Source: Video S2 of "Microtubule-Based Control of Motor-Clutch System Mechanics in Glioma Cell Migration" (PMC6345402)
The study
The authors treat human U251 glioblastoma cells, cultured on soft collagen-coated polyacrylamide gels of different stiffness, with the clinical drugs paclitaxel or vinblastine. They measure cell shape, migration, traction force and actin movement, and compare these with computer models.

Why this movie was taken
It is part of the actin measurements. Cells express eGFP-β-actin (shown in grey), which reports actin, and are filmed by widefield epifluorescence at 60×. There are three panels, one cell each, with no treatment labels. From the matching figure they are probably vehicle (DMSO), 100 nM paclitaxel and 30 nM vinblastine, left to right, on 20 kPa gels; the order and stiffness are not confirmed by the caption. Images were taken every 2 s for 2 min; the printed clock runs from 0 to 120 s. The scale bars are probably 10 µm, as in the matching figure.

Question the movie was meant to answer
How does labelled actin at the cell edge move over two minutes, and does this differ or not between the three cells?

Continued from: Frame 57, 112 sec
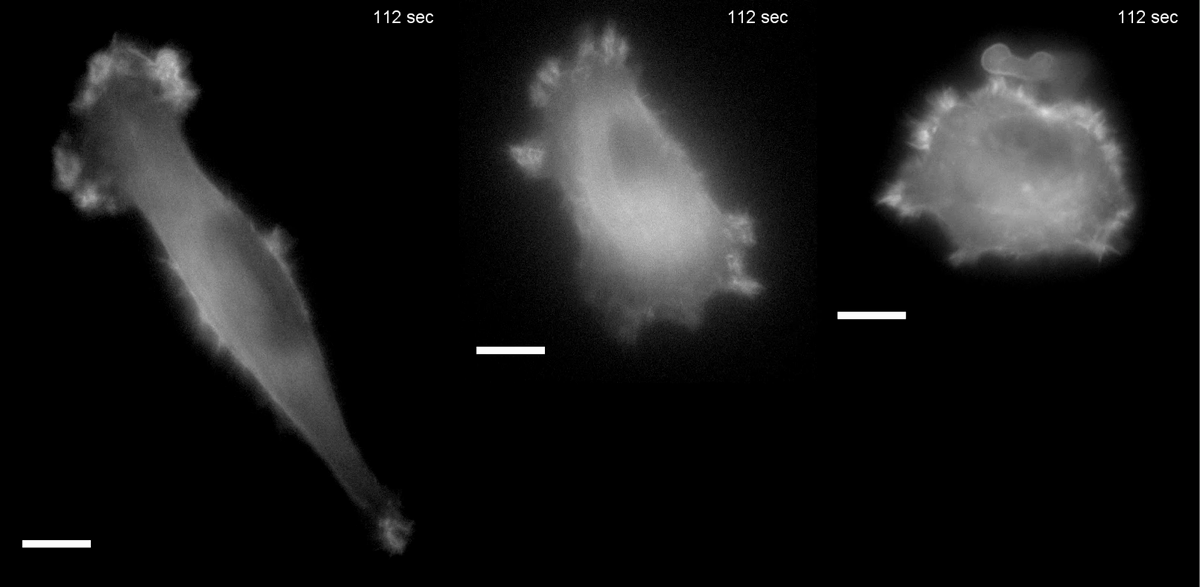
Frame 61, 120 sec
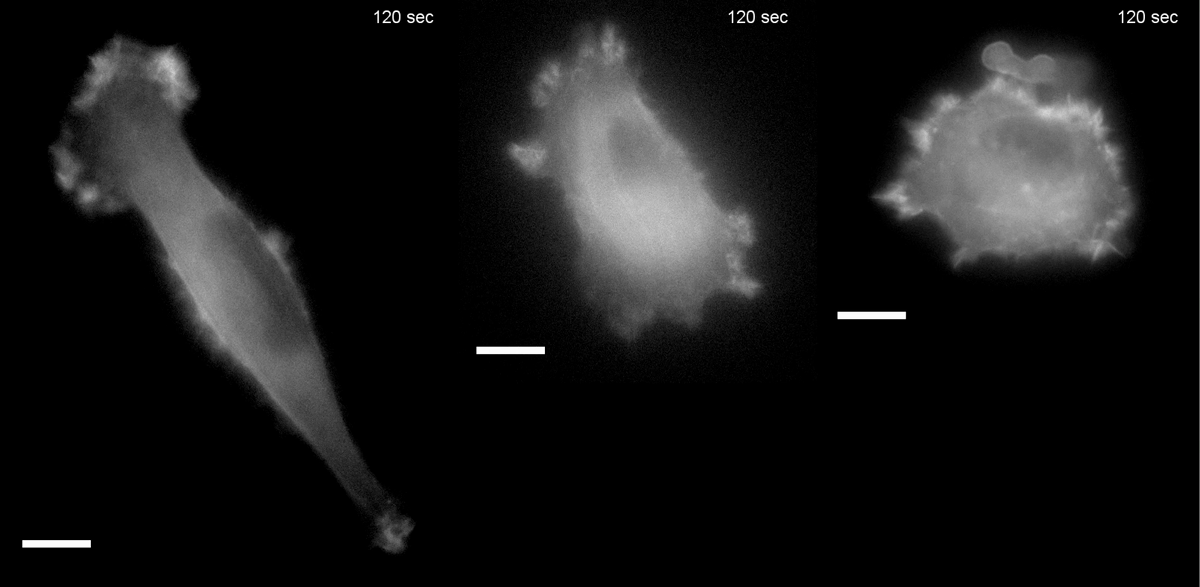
The compact cell's side tuft sends a fine point about 0.8-1 µm outward by about 116 s and then holds it, even though dense actin behind the tip is still being drawn inward. Bundles probably lengthened there faster than the network flowed back. Fine spikes also sharpen along its upper margin. The linked lobes barely move, so their earlier rapid displacement has stopped. This fits a tethered protrusion coming to rest, with the blurred wedge toward the shoulder as its probable but unresolved base.

In the elongated cell, a faint sheet fills the gap between the crown's shoulder clusters, and the base lobe softens and spreads slightly, suggesting thin lamellipodia reform where the margin had thinned. The middle cell largely keeps its clusters.

Over two minutes, all three cells renew edge actin without relocating their bodies, and in all three labelled actin moves predominantly inward at the active edges. The typical drift is about 50-75 nm/s in the elongated cell's fan, 20-30 nm/s in the middle cell's clusters, and about 20 nm/s at the compact cell's two active ends, with little along its remaining margin. These patch averages mix flow with steady glow, and one cell per panel cannot link the differences to a drug.

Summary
Glioma cells move by polymerizing actin against the edge membrane while membrane resistance and myosin drive the network inward; adhesions to collagen convert part of that flow into traction. Here all three cells kept their bodies in place, renewed edge actin locally and drew labelled actin inward. The elongated cell pushed a thin sheet from its fan by 16 s while the ridge behind it slid inward, withdrew it by 32 s, and protruded instead from the tip and shoulder. By 80 s its outer margin had drawn in and thinned, leaving separate actin zones by 96-120 s, and its end tuft compacted. The middle cell kept its actin in corner clusters: its side cluster grew about fivefold in area to 80 s and became a wedge by 112 s, while a lower cluster almost vanished. The compact cell kept spikes around its perimeter, with tufts extending and retracting by 1-2 µm. A haze beside its upper shoulder, visible from about 28 s, became a bulge by 48 s and linked rounded lobes by 112 s.

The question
The movie answers this partly. At the active edges of all three cells, actin features appear or fold near the membrane and travel inward, slowing as they go, while the cell bodies stay still. Typical drift is about 50-75 nm/s in the elongated cell's fan (about 40 in its end tuft), 20-30 nm/s in the middle cell's clusters, and about 20 nm/s at the compact cell's two active ends, with little along the rest of its margin. These averages include steady glow and so run low: individual streaks move at roughly 65-180, 45-120 and 95-225 nm/s, and these ranges overlap. Some streaks are folding ruffles or withdrawing spikes rather than pure flow. The pattern also differs: a broad fan, discrete clusters, or perimeter spikes, already so at 0 s. With one cell per panel and unconfirmed treatments, neither a drug effect nor its absence can be claimed. In U251 cells, flow has been measured from kymographs of EGFP-actin and varies with gel stiffness (PMC5458120); the same measurement across many cells is needed.

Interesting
1. The compact cell's linked lobes (64-120 s) have eGFP-actin at their rims and grew out of the hazy upper shoulder, which makes debris unlikely. They could be a tethered bleb with an actin cortex, or an upper-surface fold swinging into focus. Confidence in a bleb is moderate at best. Z-stacks with a membrane dye would test attachment; blebbistatin would test whether myosin contractility is needed.

2. The elongated cell's continuous fan breaks into separate actin zones (48, 80 and 120 s) while its actin keeps flowing inward. Local Rac activity or adhesion may sustain assembly in some stretches while others empty. The split is fairly certain despite overall dimming; the cause is a guess. Imaging a Rac sensor and paxillin alongside actin would test it.

3. The middle cell's side cluster grows from about 3 to 16 µm² by 80 s, while a lower cluster loses most of its signal (8, 80 and 120 s). Protrusions may compete for actin or its nucleators, but independent fluctuation or local focus change could look the same. The opposite trends are clear; confidence in competition is low. Longer TIRF movies could test for anticorrelation, and locally photoactivating Rac could show whether boosting one cluster weakens another.

